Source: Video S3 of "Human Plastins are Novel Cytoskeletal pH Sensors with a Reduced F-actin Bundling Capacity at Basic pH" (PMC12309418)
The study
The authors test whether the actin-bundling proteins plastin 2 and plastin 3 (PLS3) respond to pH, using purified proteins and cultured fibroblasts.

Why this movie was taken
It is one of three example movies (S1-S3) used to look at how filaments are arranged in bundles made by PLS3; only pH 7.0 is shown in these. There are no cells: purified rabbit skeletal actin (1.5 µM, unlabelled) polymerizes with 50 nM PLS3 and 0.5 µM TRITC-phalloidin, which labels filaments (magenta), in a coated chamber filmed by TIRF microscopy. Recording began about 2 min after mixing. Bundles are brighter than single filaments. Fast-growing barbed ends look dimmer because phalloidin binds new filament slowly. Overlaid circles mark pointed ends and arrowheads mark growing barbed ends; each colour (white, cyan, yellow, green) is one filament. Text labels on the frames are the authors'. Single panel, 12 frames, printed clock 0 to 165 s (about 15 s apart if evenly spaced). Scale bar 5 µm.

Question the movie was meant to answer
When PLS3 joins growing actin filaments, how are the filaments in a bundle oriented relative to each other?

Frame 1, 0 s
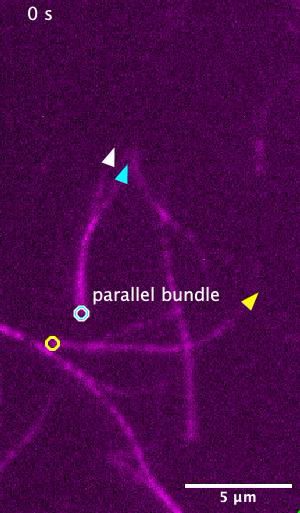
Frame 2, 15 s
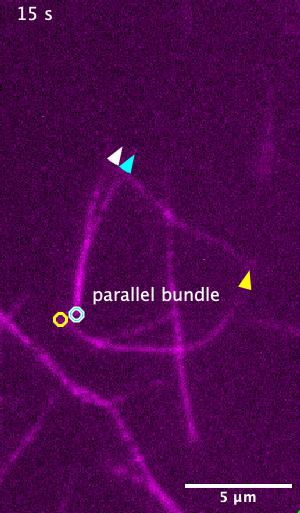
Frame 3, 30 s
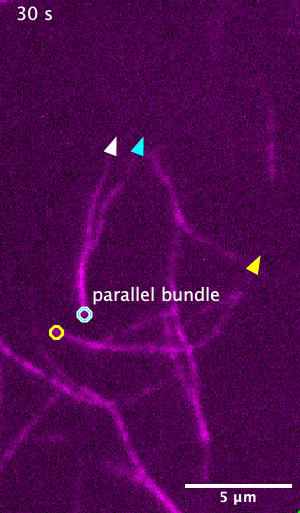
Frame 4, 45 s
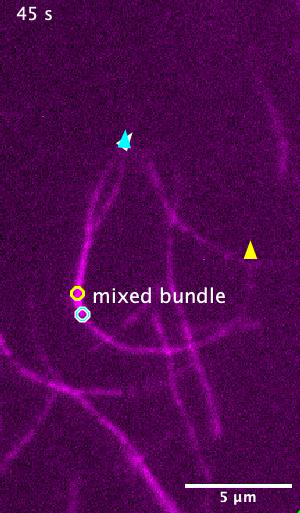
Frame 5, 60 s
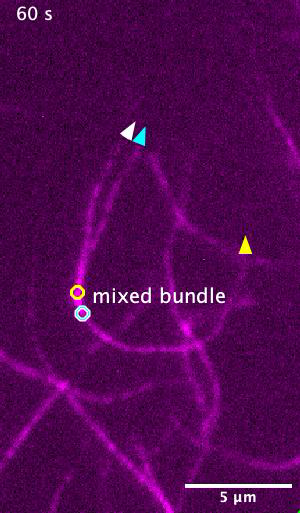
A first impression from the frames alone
The parallel pair has coincident pointed ends from the first frame. Frames: white and cyan pointed-end marks coincide within the marker size throughout and move together by no more than about 0.4 µm. Inference: two independently nucleated filaments joining sideways should usually have offset ends, as yellow and green do. Coincidence could mean that the filaments nucleated together or beside one another on a PLS3- or phalloidin-stabilized seed, making their parallel polarity inherited from nucleation and not chosen by the crosslinker. This matters for using the pair as evidence of free orientation choice. A common surface anchor or a marker-placement convention could give the same picture.

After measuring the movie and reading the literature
Two bundled filaments start close together
In one pair of actin filaments lying side by side, the two rear ends sit within about a micrometre of each other, but their exact match comes from how the marks were drawn and how the pair formed was never filmed.

First, what could not be tested: how this pair formed. There are no frames before clock 0, no unmarked images and no actin-without-PLS3 control among the files. The evidence is one pair in one movie, with raw pixels usable in 3 of 12 frames.

Actin bundles may have filaments pointing the same way because a crosslinker joined them so, or because they were born together. The first reader saw that two parallel filaments carry the same pointed-end mark and suggested shared birth.

The mark is real but says less than it seems. It is one double ring whose two centres agree to 0.02 µm in 12 of 12 frames, most simply a drawing convention. It also covers the pixels that would decide the question.

Under the mark, the raw image supports closeness. In frames 1-3 the stem is roughly as bright as its two arms together right up to the ring. But the exact match is not supported: the best-fit offset is non-zero in 3 of 3 frames (0.6, 0.9, 0.6 µm), zero is allowed in 2 of 3, and without the ring-hole pixels offsets up to 1.1-1.4 µm fit. Simulated offsets were recovered, but the real control in Video S1 gave only a 1.13-1.23-fold step, so brightness is a poor filament counter here. I conclude only "within about a micrometre".

Both filaments are already about 7 µm long at clock 0, so their origin is minutes earlier. Clip zero is not generally mixing time: late Video S2 matches the start of an S4 panel. No earlier view of this field was found. Coincident marks appear in 0 of 2 other annotated movies. In S1, yellow and cyan are separate before joining in parallel; white's tip already touches yellow's pointed end at that clip's start, so that join is less clear. One clear case suffices to show that PLS3 pairs need not share a birth.

Against my reading, early lengths are similar (9% and 4% apart at frames 1 and 3), as shared birth would also give. Chance closeness is not rare: perhaps one pair in eight under a simple geometric guess. Shared seed, breakage, anchoring and sliding remain open.

The source text, Figure 1 and captions do not discuss pointed-end offsets in what I read. T-plastin cryo-EM found both orientations at nearly equal frequency, so orientation freedom does not rest on this pair. Early alignment of growing filaments is described for fascin, and bundle seeds likewise. What remains is a caution: a pair whose joining was not filmed is weak evidence about crosslinker choice.

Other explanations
(1) Common nucleation or a shared seed, so polarity is inherited: about 0.15. For: close pointed ends, similar early lengths. Against: birth unseen; non-zero best offset in 3 of 3 frames; no second case; no control without PLS3.
(2) Breakage of an older parallel pair leaving flush ends: about 0.1. For: gives flush ends without shared birth. Against: no break or matching fragment was identified; not specifically tested.
(3) Common surface anchor, or sliding: about 0.15. For: methylcellulose crowding; the end drifts by only about 0.4 µm; anillin maximizes overlap of bundled filaments (abstract only). Against: an anchor explains why the end stays put, not why two ends meet; sliding a shorter filament along a longer one need not align pointed ends.
(Chance is inside the best explanation. If pointed offsets were uniform over about ±7 µm, 11-14% of pairs would fall within 0.8-1 µm; this is a geometric estimate, not a measured rate, and the authors selected the example.)

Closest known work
Nearest: PMC9479110 (opened in passages): fascin crosslinking begun early in elongation aligns growing filaments and makes a template for the bundle. Same idea of early alignment; differs in protein (fascin, parallel-preferring) and in using preassembled filament populations.
PMC2538570 (opened in passages): citing earlier work, says fascin promotes bundle nuclei of short filaments that serve as seeds. Same as the proposed common seed; differs in protein, no two-filament pointed-end offsets in passages read.
PMC9478642 (opened in passages): T-plastin (PLS3) forms parallel and antiparallel bundles at nearly equal frequency by cryo-EM; no filament origin in passages read.
PMC5404920 (opened in passages): fimbrin bundles by TIRF, severed filaments join nearby bundles.
PMC7511357 (opened in passages): T-plastin in cells; no plastin nucleation found in passages read.
PMC8319318 (abstract only): anillin maximizes overlap.
Left as new: only one plastin example with close pointed ends, of unknown origin.

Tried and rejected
Looked for an earlier view of the S3 field in S4 and S5: template matching found S2 in S4 (r up to 0.83, positive control) and perhaps part of S1 (about 0.6), but S3 reached only 0.56 with offsets that disagreed between frames. An earlier matcher was unreliable and a slow version printed nothing. A ridge profile wandered off the stem by frame 6 and was disturbed by marks after yellow joined, so only frames 1-3 were used. The first step fit crashed after frame 1 (it also gave 0.6 µm) and was rerun. Automatic ring finding in S1 missed rings, so waypoints were set by hand. A bright blunt filament in S2 showed no separable pair.

